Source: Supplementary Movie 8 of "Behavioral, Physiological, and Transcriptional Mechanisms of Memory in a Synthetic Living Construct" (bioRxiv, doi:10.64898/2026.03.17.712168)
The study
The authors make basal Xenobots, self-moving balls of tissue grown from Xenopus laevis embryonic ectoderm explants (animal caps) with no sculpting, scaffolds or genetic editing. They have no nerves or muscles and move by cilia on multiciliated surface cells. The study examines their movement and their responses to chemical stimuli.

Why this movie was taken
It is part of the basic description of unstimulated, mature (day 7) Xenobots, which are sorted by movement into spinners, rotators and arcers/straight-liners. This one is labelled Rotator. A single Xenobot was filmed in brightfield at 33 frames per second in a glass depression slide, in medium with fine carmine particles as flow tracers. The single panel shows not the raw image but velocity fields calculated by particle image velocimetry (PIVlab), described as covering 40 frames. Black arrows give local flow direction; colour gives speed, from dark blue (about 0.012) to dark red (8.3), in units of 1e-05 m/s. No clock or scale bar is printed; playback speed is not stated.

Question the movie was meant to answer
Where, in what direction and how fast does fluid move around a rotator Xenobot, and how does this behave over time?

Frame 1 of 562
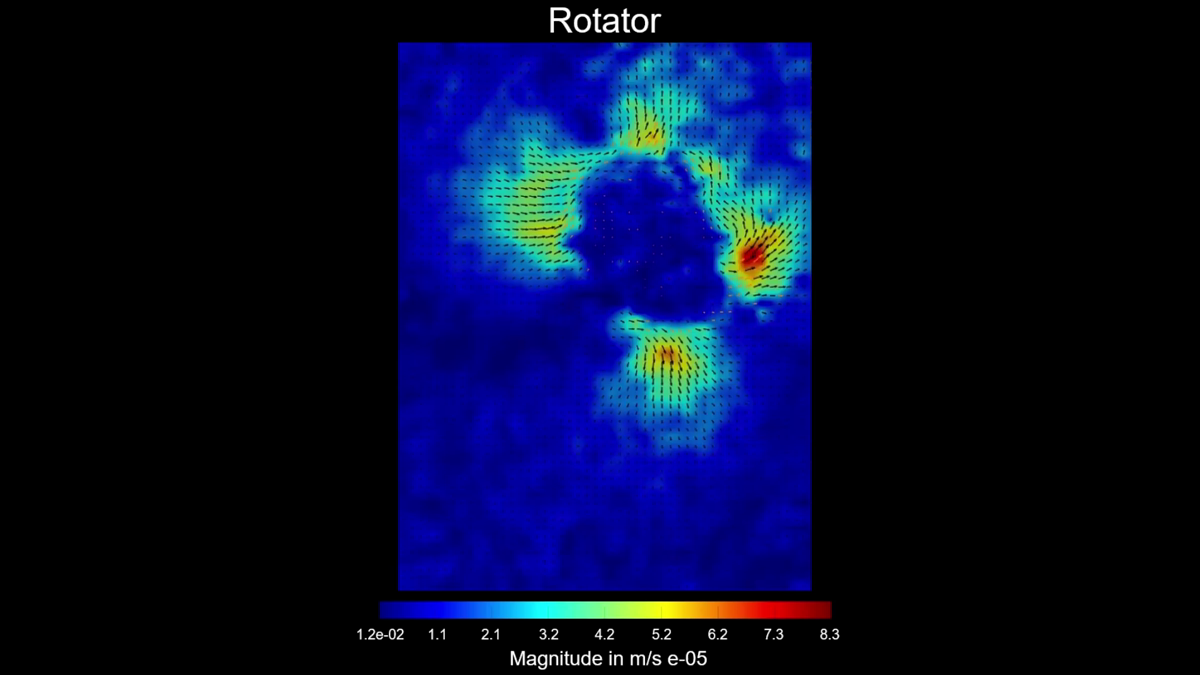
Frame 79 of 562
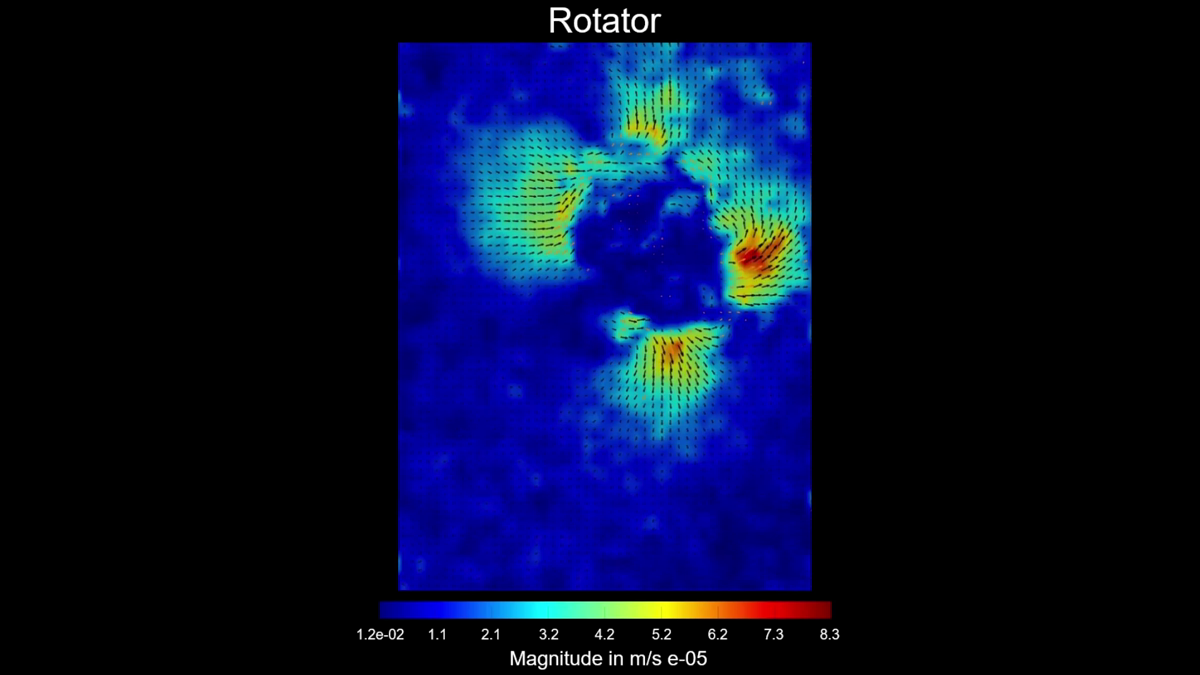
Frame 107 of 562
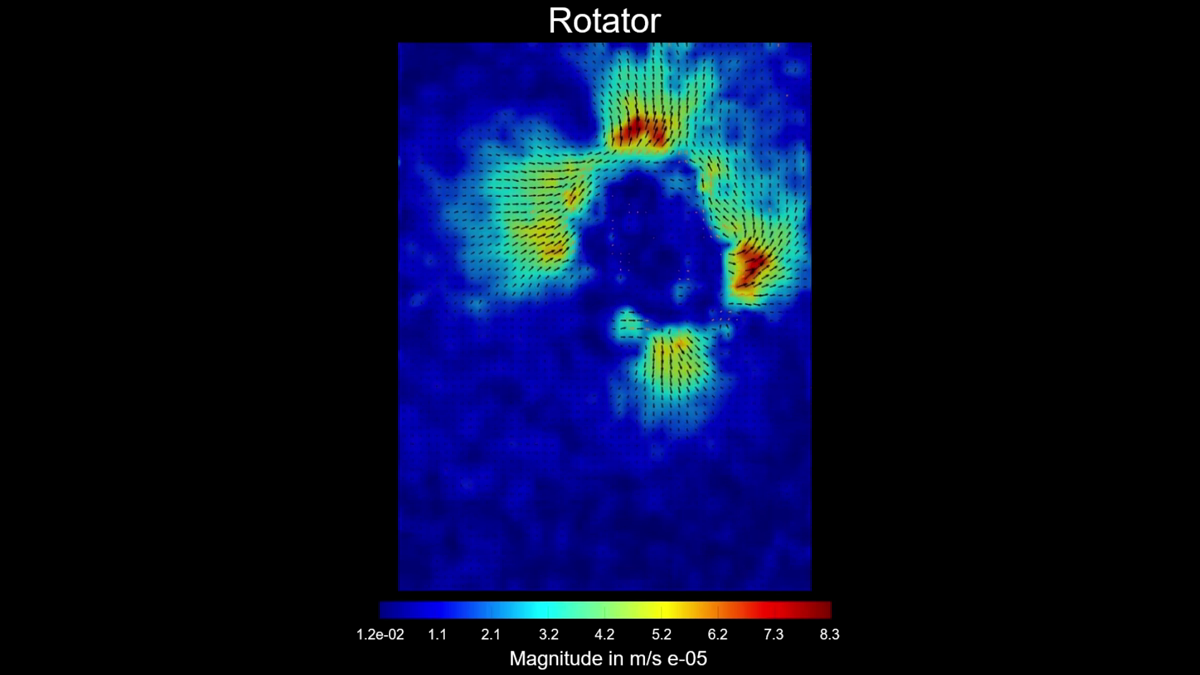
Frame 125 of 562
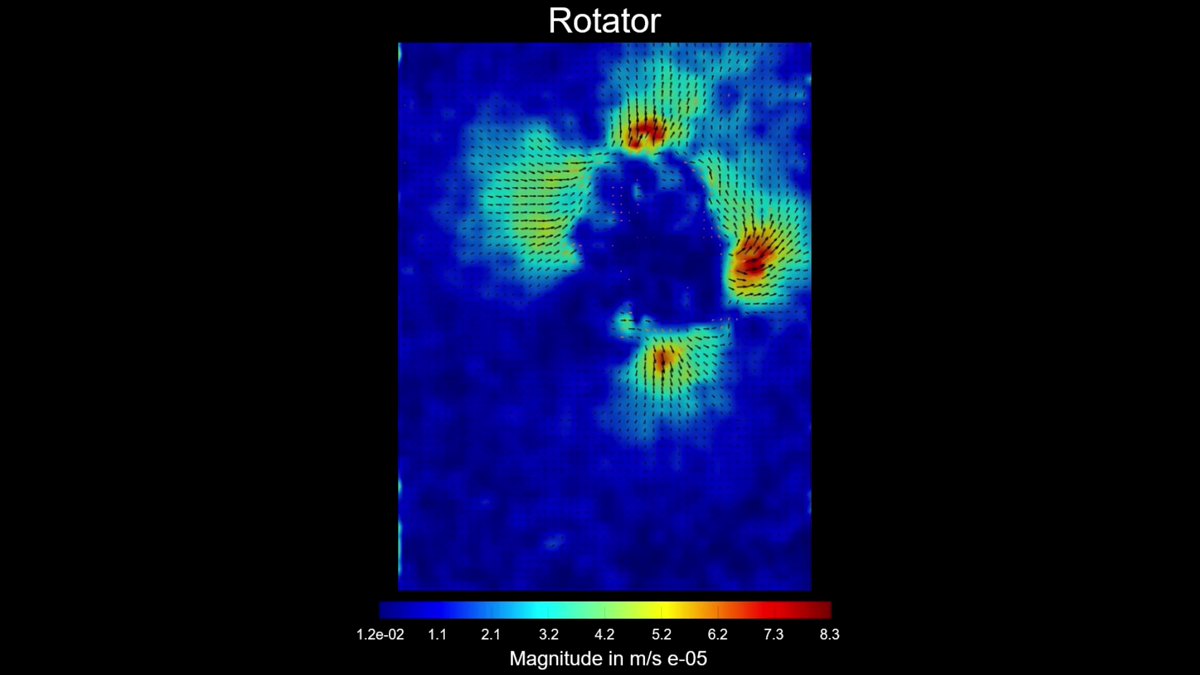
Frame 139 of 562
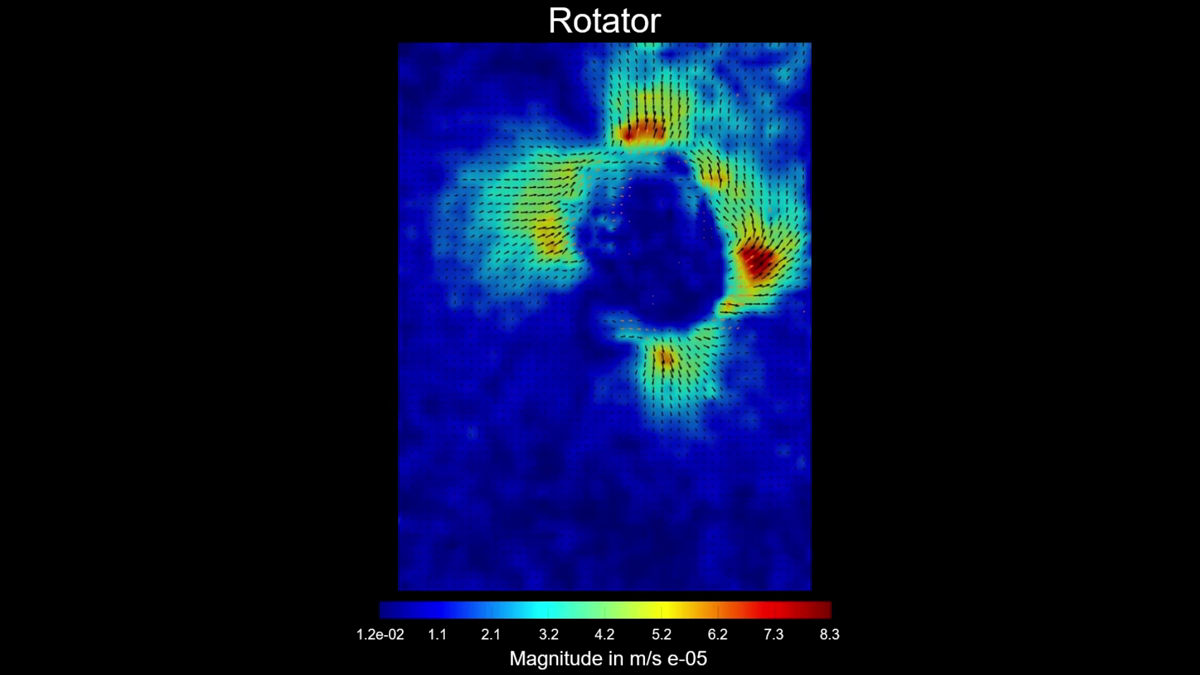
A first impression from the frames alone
The upper-lower swing looks quasi-periodic, with a cycle of roughly 2.7 flow estimates. Seen: on the contact sheets the lower fan is short near frames 17, 49, 97, 145, 193, 225, 305, 401, 449 and 529. It is less clearly short near 273, 353 and 497. In between it is long, for example at 81, 113, 161-177, 209, 257, 289, 369-385, 433, 465-481 and 545. Counted in new flow estimates, the short states recur every 2 or 3, averaging about 2.7 by eye. The upper outflow or upper right flank is often strong in the same estimates. The notes treat these as separate small shifts and do not test for regularity. Inference: if the estimates are consecutive at 33 per second, the apparent rhythm is about 12 Hz, which could also be an alias of about 21 or 45 Hz. Established knowledge: Xenopus multiciliated cells beat at tens of hertz, so an undersampled beat is possible. However, distant water shares the swing, which ciliary forcing should not do strongly. Rhythmic movement of the medium or body, stage vibration, or aliased lamp flicker combined with a rolling shutter are serious rivals.

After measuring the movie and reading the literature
Fast flow flicker is probably a shared shake
Water flow measured around a Xenobot flickers up and down about every 2.9 camera frames, but much of this looks like one small vertical step shared by all the water, and the same rhythm appears in the raw film of another Xenobot, which points to shaking or a recording effect more than to beating cilia.

A rotator Xenobot pushes water away above and below and draws it in from the left. The first reader saw the upper and lower streams trade strength every two or three flow estimates and asked whether an undersampled beat was showing through.

What is untested comes first. There is no dead explant and no second frame rate, so the cause is inferred. The rotator's own raw film, available only at every second frame, shows no such rhythm in common motion, though an injected 0.03-pixel control was found.

The swing is real. The 39 distinct fields show upper and lower outflow opposed (r = -0.80), and 7 of 8 regions peak at 0.342-0.349 cycles per estimate, about 11.4 Hz at 33 fps. With 39 points only 3 of 8 regions pass p < 0.05, uncorrected.

Its form looks less like jets waxing and waning than like a small vertical velocity added to the water. The sign follows local flow direction (r = 0.78), even within the left inflow (r = 0.84). In 4 of 4 sectors the sector's shift is predicted by the others (r = 0.63-0.91). At the rhythm's frequency an added shift explains 49% and a proportional change 12%; about half is unexplained.

A different Xenobot, the arcer, gives the strongest check. Its PIV movie peaks at 0.345. In its raw film, common vertical motion has a line at 0.346 (p < 1/300) and common horizontal motion does not. After fitting a proportional term too, the vertical line of 0.014 pixel remains and survives removal of a run of uneven frames. Two animals sharing one vertical frequency suggests the rig. Brightness does not carry the line, which argues against flicker.

Several results pull the other way. The rhythm is absent from the spinner and from Movie 16, which shows 0.19 before ATP, so it occurs in 2 of 4 recordings. In the arcer's raw film a gain of about 7-8% fits better than uniform shift, body and water share it, and distant water moves less. That could be uneven frame timing or a true pulsation. In the rotator the body interior does not follow the signed shift.

I accept the observation and favour undersampled rig or image motion at about 65%, with cilia-driven pulsation or rocking at about 15%. The passages read and Figure 2 do not report it. Volvox PIV at 500 fps shows a travelling beat-cycle disturbance instead. Refilming at 300 fps or more beside a dead explant would decide. Until then, common motion should be removed before single PIV fields are compared.

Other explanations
1. Cilia-driven pulsation or rocking of body and water together (about 15%). For: in Movie 9 body and water share a similar gain (6.6% and 7.9%, phases -9 and -29 degrees) and amplitude is highest near jets. Against: vertical-only shared shift, same frequency in two Xenobots; the gain line alone is weak (p 0.31 all frames; 0.06 without the uneven stretch).
2. Uneven frame timing (about 10%, may add to the main cause). For: scales all displacements; Movie 9 has a run of repeated then jumped frames every 3-5 frames. Against: cannot make upper and lower swing oppositely (Movie 8 r = -0.80; gain explains 12%); the vertical line persists without that run.
3. Undersampled beat modulating separate jets (about 5%). For: upper slope 1.48 and upper residual band power (p 0.001, p_peak 0.285). Against: opposite changes within one inflow.
4. Chance rhythm in irregular jitter, Movie 8 only (about 5%): modest p values; weakened by Movies 9 and 10.
5. Lamp flicker with rolling shutter: Movie 9 shows no brightness line at 0.3465, whole-area or in any of 14 row bands. Unlikely.
6. Repeated or spliced fields in Movie 8: rejected.

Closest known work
Nearest opened: PMC4528573 (passages), Volvox PIV at 500 fps showing a flow disturbance travelling over the colony in each flagellar beat. Same: PIV around a ciliated/flagellated ball. Differs: fully sampled and held on a pipette; here a vertical step shared over the field and undersampled. PMC6165422 (passages): micro-PIV review with rigid-object stabilisation; same need to remove common motion, but the passages read do not describe vibration aliasing. PMC12110593 (passages): Xenopus ciliary flow; no beat frequency found in the passages. PMC12015265 (abstract opening only): basal Xenobot transcriptomics. What is left as new is only a data-quality caution for these movies. No paper reporting this rhythm was found in 7 searches.

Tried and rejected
First colour decode failed; its numbers are discarded. Arrow length is unrelated to colour speed, so only time-averaged arrow directions were used. Automatic arrow directions for Movies 10 and 16 were unreliable; a vertical 0.353 peak there is not used. There a common gain (12%) also fitted better than shift (7%). Movie 7 welch spectra are ambiguous at stride 2 and were replaced by checks. My expectation that uniform shift alone would fit raw Movie 9 failed: gain fitted better. A second Movie 9 line at 0.445 and one at 0.222 are unexplained.

